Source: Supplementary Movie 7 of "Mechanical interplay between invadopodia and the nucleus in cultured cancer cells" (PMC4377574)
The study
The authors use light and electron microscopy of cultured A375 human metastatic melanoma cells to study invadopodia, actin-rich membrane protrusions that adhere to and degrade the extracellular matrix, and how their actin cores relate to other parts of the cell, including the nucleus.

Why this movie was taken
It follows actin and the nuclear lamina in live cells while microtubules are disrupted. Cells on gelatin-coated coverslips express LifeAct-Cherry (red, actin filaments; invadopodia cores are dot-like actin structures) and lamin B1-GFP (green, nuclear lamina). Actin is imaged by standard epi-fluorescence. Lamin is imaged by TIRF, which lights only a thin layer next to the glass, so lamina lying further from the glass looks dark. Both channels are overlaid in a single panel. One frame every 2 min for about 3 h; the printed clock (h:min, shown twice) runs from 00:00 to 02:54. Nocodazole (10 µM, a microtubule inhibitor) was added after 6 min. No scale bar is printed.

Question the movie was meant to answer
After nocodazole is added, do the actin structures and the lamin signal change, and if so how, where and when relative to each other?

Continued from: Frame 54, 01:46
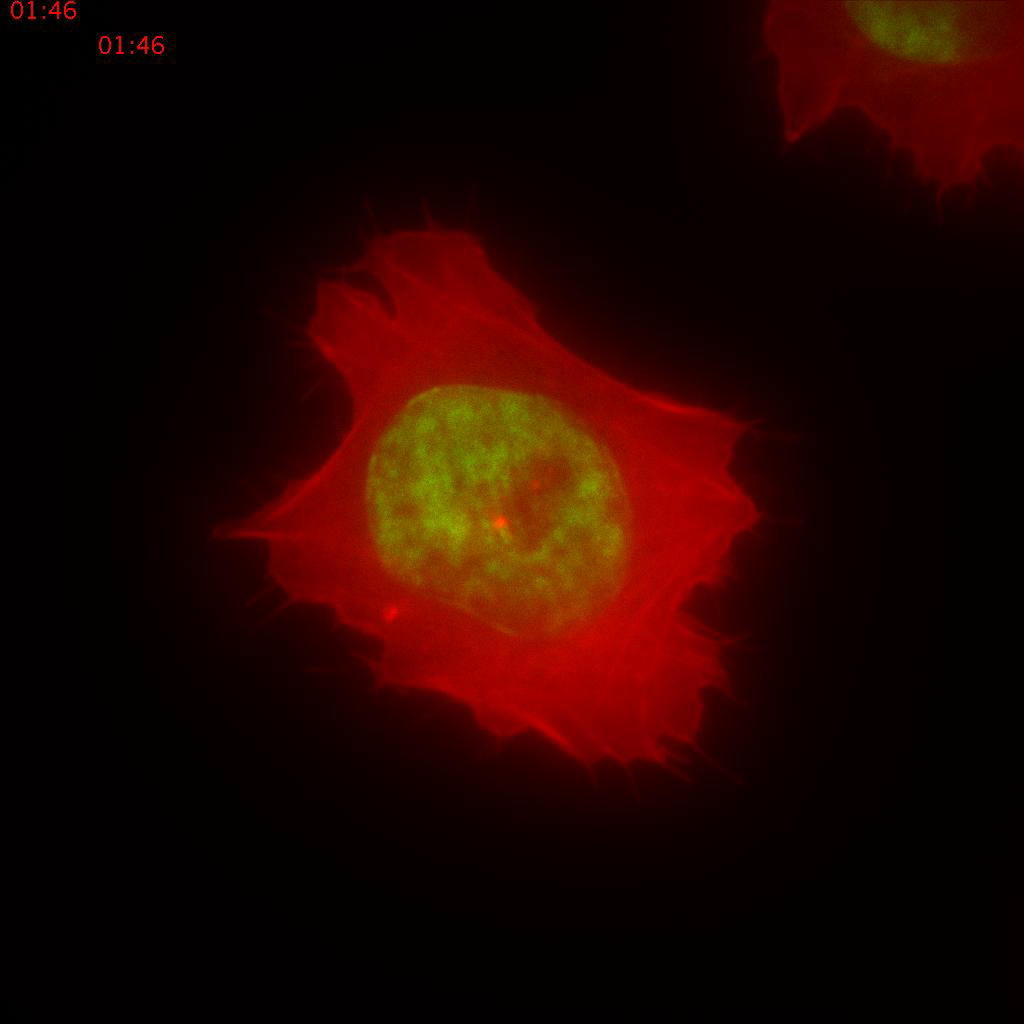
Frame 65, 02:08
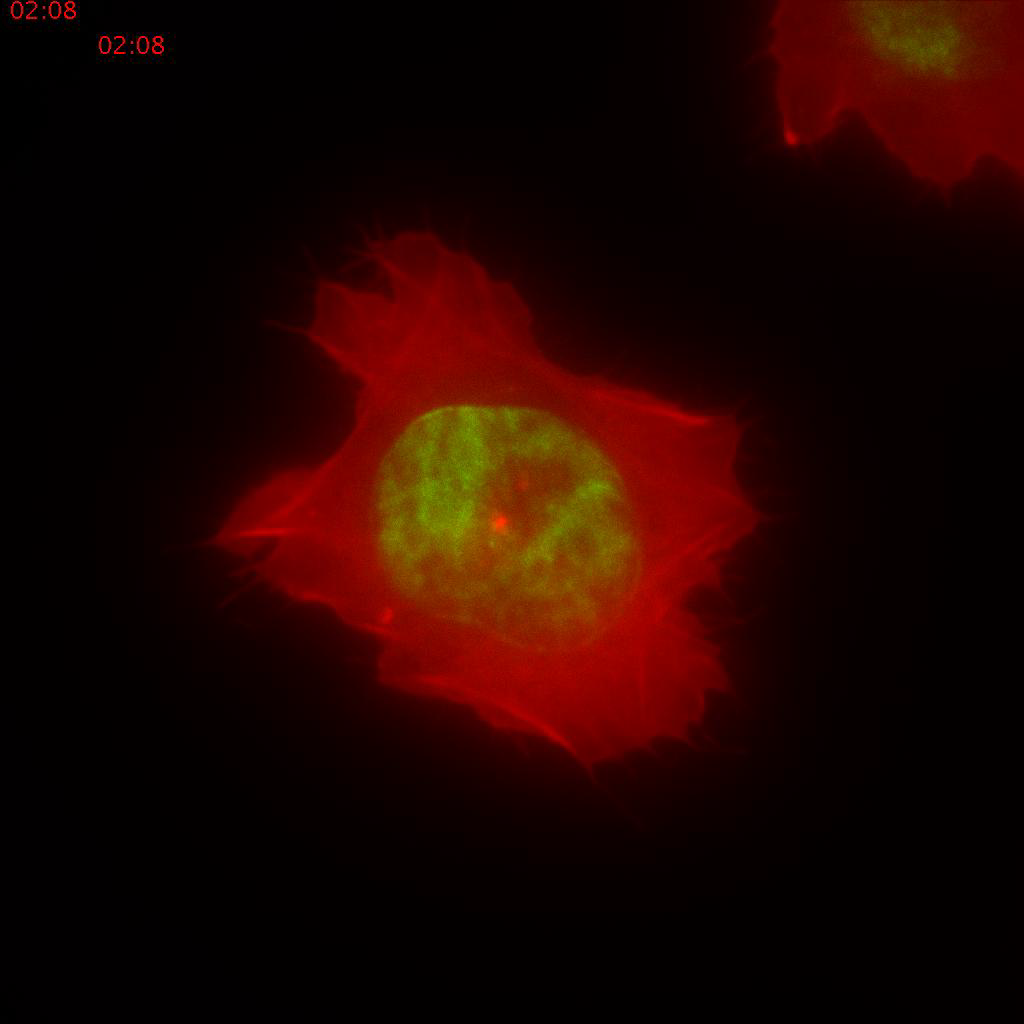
The nucleus probably slides and wrinkles around actin cores that stay anchored to the matrix. The nuclear outline shifts by about 6% of its length toward the lower right of the cell, while the large core stays put and the core outside the nucleus barely moves. The dimmer nuclear zone in the LifeAct signal shifts with the lamin, so the nucleus itself has moved, yet the lamin-poor pocket stays with the cores instead of following the outline.

From about 01:56 lamin B1 loses its mottled texture. At 02:02 a narrow stripe runs inward from a bright bead on the upper nuclear margin, and by 02:04 to 02:08 the lamin forms a broad band on the left and a diagonal ridge across the right. The lower zone dims, while the ridge closes the pocket's downward extension, so the widening I described at 01:46 was temporary. Selective gain and loss suggest folding under uneven tension; bleaching would dim everything.

The large core remains strong two hours into nocodazole, and its upper right neighbour survives faintly. The small core below returns weakly at 01:52 to 02:02 and is gone at 02:04 to 02:08. The lamina is thus reshaped while the main cores stay. The upper lobe narrows while the left margin spreads, so cortical forces may be driving this.

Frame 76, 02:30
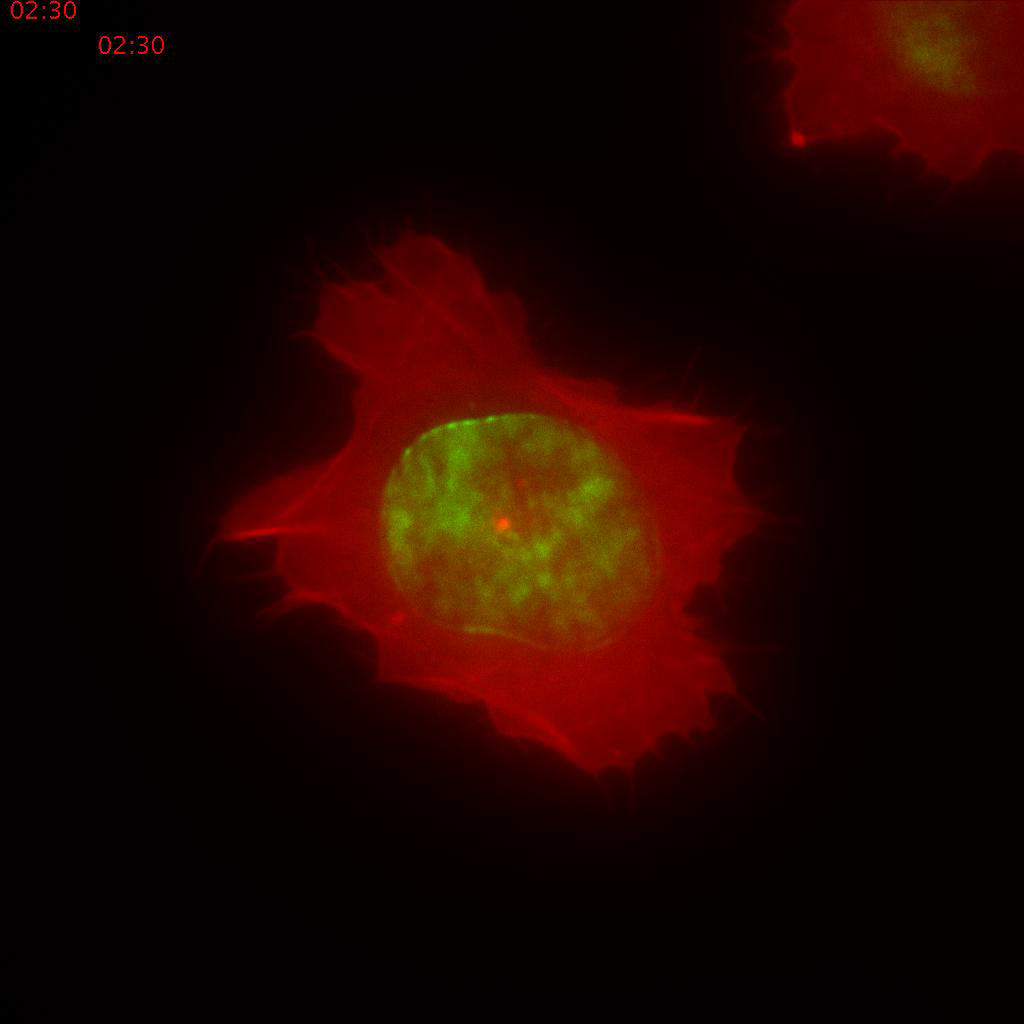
The nucleus is probably still being reshaped by uneven tension, spreading toward the cell's right while the large actin core stays nearly fixed. The right nuclear margin moves outward more than the left margin shifts, so sliding alone does not explain it. The left band of lamin B1 splits into parallel stripes at 02:10 to 02:14; the band and the diagonal ridge then break into patches, and by about 02:20 lamin brightens below the large core. From 02:16 onward it also sharpens into thin lines along the upper left and lower margins, becoming beaded at the top by 02:30. The stripes and lines probably mark envelope folds or edges drawn toward the glass.

The large core fluctuates and is strongest at 02:30, while its upper right neighbour dims only slightly even though the pocket around it partly fills. The small core below the large one is no longer visible, and lamin over its site rises above the nuclear average by about 02:14. Core loss came first there, but lamin rises just as much beside the site while the nucleus slides across it, so the link is weak. The core outside the nucleus fades late, and the cell margin remodels only modestly, with no renewed collapse.

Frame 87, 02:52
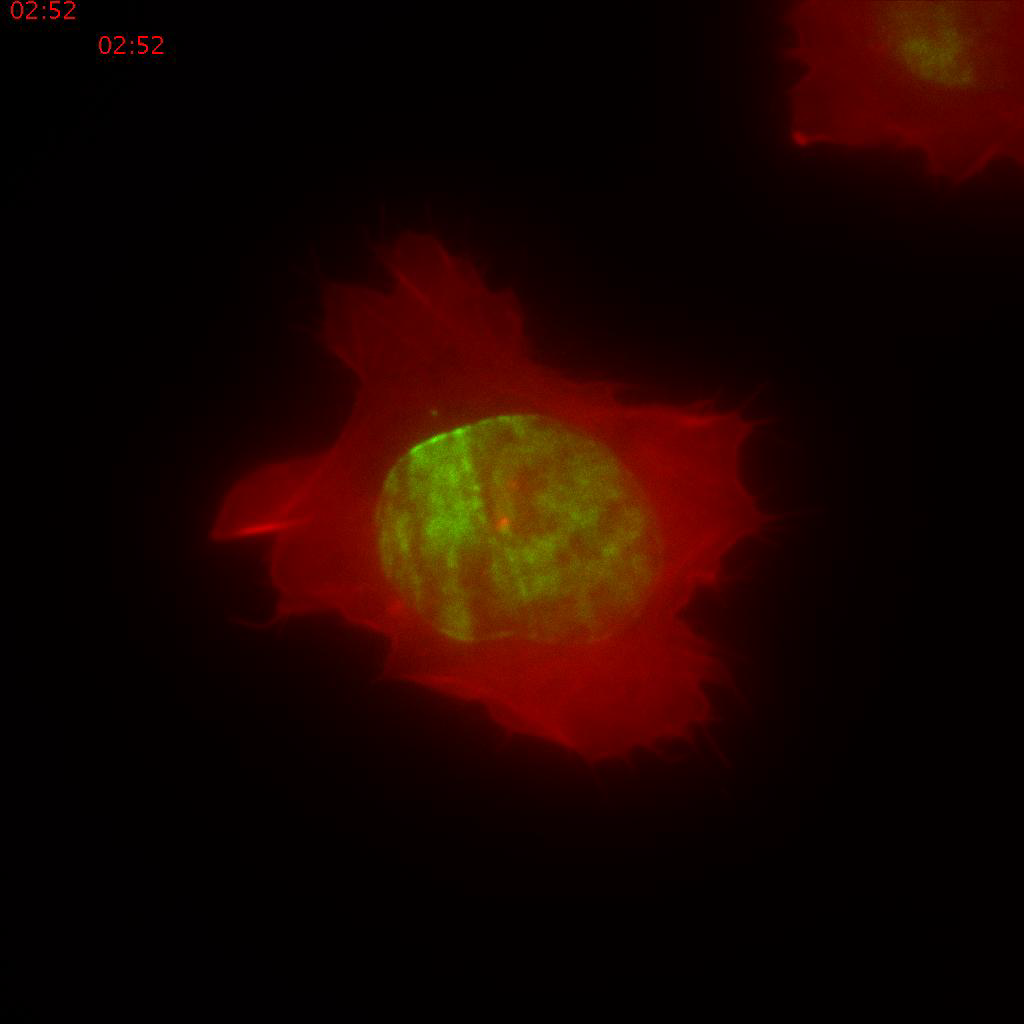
The lower nuclear envelope is probably wrinkling under directional tension, then gathering into a broader contact with the gelatin. From 02:34 to 02:38 lamin B1 again forms parallel stripes, as it did briefly at 02:10 to 02:14, now running inward from the beaded upper margin. The beads lie where stripes meet it, which supports the folds I proposed at 02:30. By 02:44 to 02:48 the left stripes have merged into a bright, sharp-edged wedge with a narrow strip reaching the lower margin. A dim groove separates the wedge from the smoother right side. Focus or bleaching would not easily produce this pattern.

The large core sits beside the groove's lower end. It weakens around 02:40 and partly recovers while the wedge persists, so it may help position the fold but does not set lamina height alone. Its upper right neighbour remains faint and shifts slightly toward the groove. The core outside the nucleus brightens again by 02:34, so its fading at 02:30 was temporary, then becomes diffuse from 02:40. The cell margin changes little, making renewed whole-cell contraction an unlikely cause.

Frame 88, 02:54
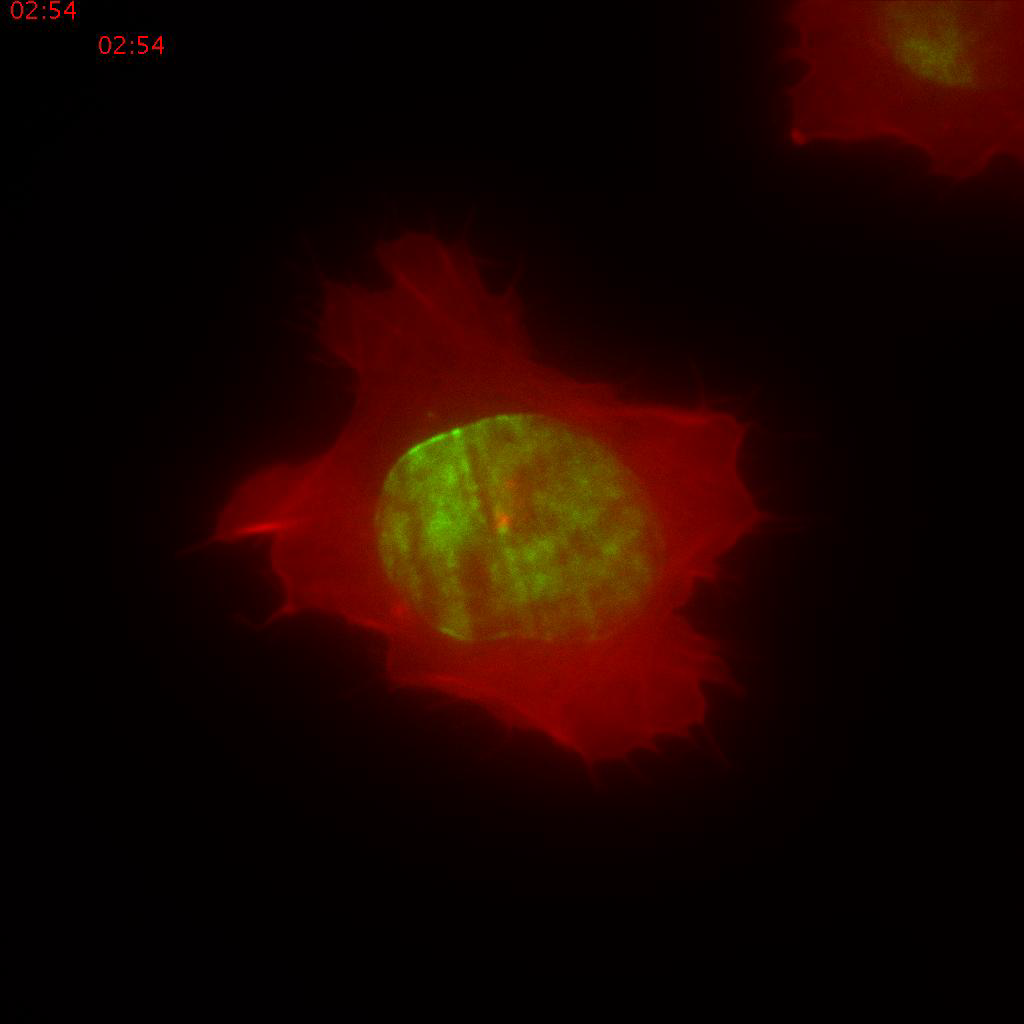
The nuclear envelope probably keeps its fold while the lamina beside it settles slightly. The dim groove narrows into a straight cleft running from the beaded upper margin toward the large actin core, lamin B1 gains a little on its right flank, and the wedge on its left becomes less uniform. Crisper spikes at the cell margin suggest a small focus change, which could account for some of this sharpening. The large core stays beside the cleft, its upper right neighbour remains faint, and the cell outline hardly moves.

Over the whole movie, contraction and the collapse of most actin under the nucleus came within eight minutes of nocodazole, and lamin filled the emptied zone over the next quarter of an hour. Settling and folding then continued for hours around a large core that lasted to the end. The clearest order is this first one: the lower cores went by 00:12 to 00:14, and lamin over their sites rose only from 00:16. The lamina also descended beside the surviving core, so cores probably help shape the envelope alongside contractile forces. Without an untreated cell, the slow later changes cannot be assigned to microtubule loss.

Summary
Invadopodia push actin cores into the matrix, while contractile actin and the nuclear envelope share the space above. At 00:00 this melanoma cell is well spread, and LifeAct-marked cores lie in a central band where lamin B1 is weak between two brighter patches. The lower envelope is probably raised there. By 00:12, six minutes after nocodazole, the spread area has shrunk by about 14%, as expected if microtubule loss activates RhoA and myosin (shown in breast cancer cells, PMC7399486), which are not imaged here. By 00:14 the lower cluster of cores and the one beside it have fallen to about a tenth of their LifeAct signal, while a large core above them survives. Lamin B1 enters the emptied zone from 00:16 and is about level with its surroundings by 00:30, so the nucleus probably settles toward the gelatin. A shifting lamin-poor pocket remains beside the surviving cores. A small core below the large one flickers in place until about 02:02, then is lost. After 01:56 the lamina reorganises into a ridge, stripes (briefly at 02:02 and 02:10 to 02:14, again from 02:34) and a cleft by 02:54. The large core survives throughout.

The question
Largely answered for the first half hour. Both signals change: cell contraction and selective loss of subnuclear cores by 00:12 to 00:14, then lamin B1 gain over their sites from 00:16 to 00:30. Core loss therefore precedes lamina descent by a few minutes, despite a focus drift at 00:08 to 00:10, because lamin over those sites stayed flat until 00:14. The coupling is not exclusive: lamin also advances around the surviving core, and later it falls or rises without lasting core changes. In the paper's companion nocodazole and washout movie, a second cell contracts, loses its cores and gains lamin within minutes, and cores return from about 00:18 to 00:24 onward, which supports a drug effect on the early events. Compare 00:06, 00:14, 00:30 and 02:54. Without an untreated cell or a microtubule label, the later changes cannot be attributed to nocodazole.

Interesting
The lower envelope ends with a straight cleft beside the large core (cleft at 02:54, after stripes that came and went from 02:02). The core may pin a fold under directional tension. The pattern is clear, the cause uncertain. Three-dimensional super-resolution imaging, with laser ablation of the core or blebbistatin, would test it.

The visible area of the nuclear footprint grows by roughly a fifth from 00:00 to 02:54, most of it by about 01:00, although the cell's spread area shrinks. The nucleus may be flattening under contractile actin, or more of its margin may be entering the TIRF layer. Confidence is moderate to low; confocal height and volume measurements with and without ROCK inhibition would distinguish these.

Cores respond very differently to the same drug: most of the actin beneath the nucleus disassembles within eight minutes, while one large core a short distance away lasts nearly three hours. The survivor may be a mature, matrix-engaged invadopodium or one less dependent on microtubules. The difference is certain, the reason a guess. Fluorescent gelatin, Tks5 labelling and actin photobleaching would show which cores degrade matrix and how quickly their actin turns over.

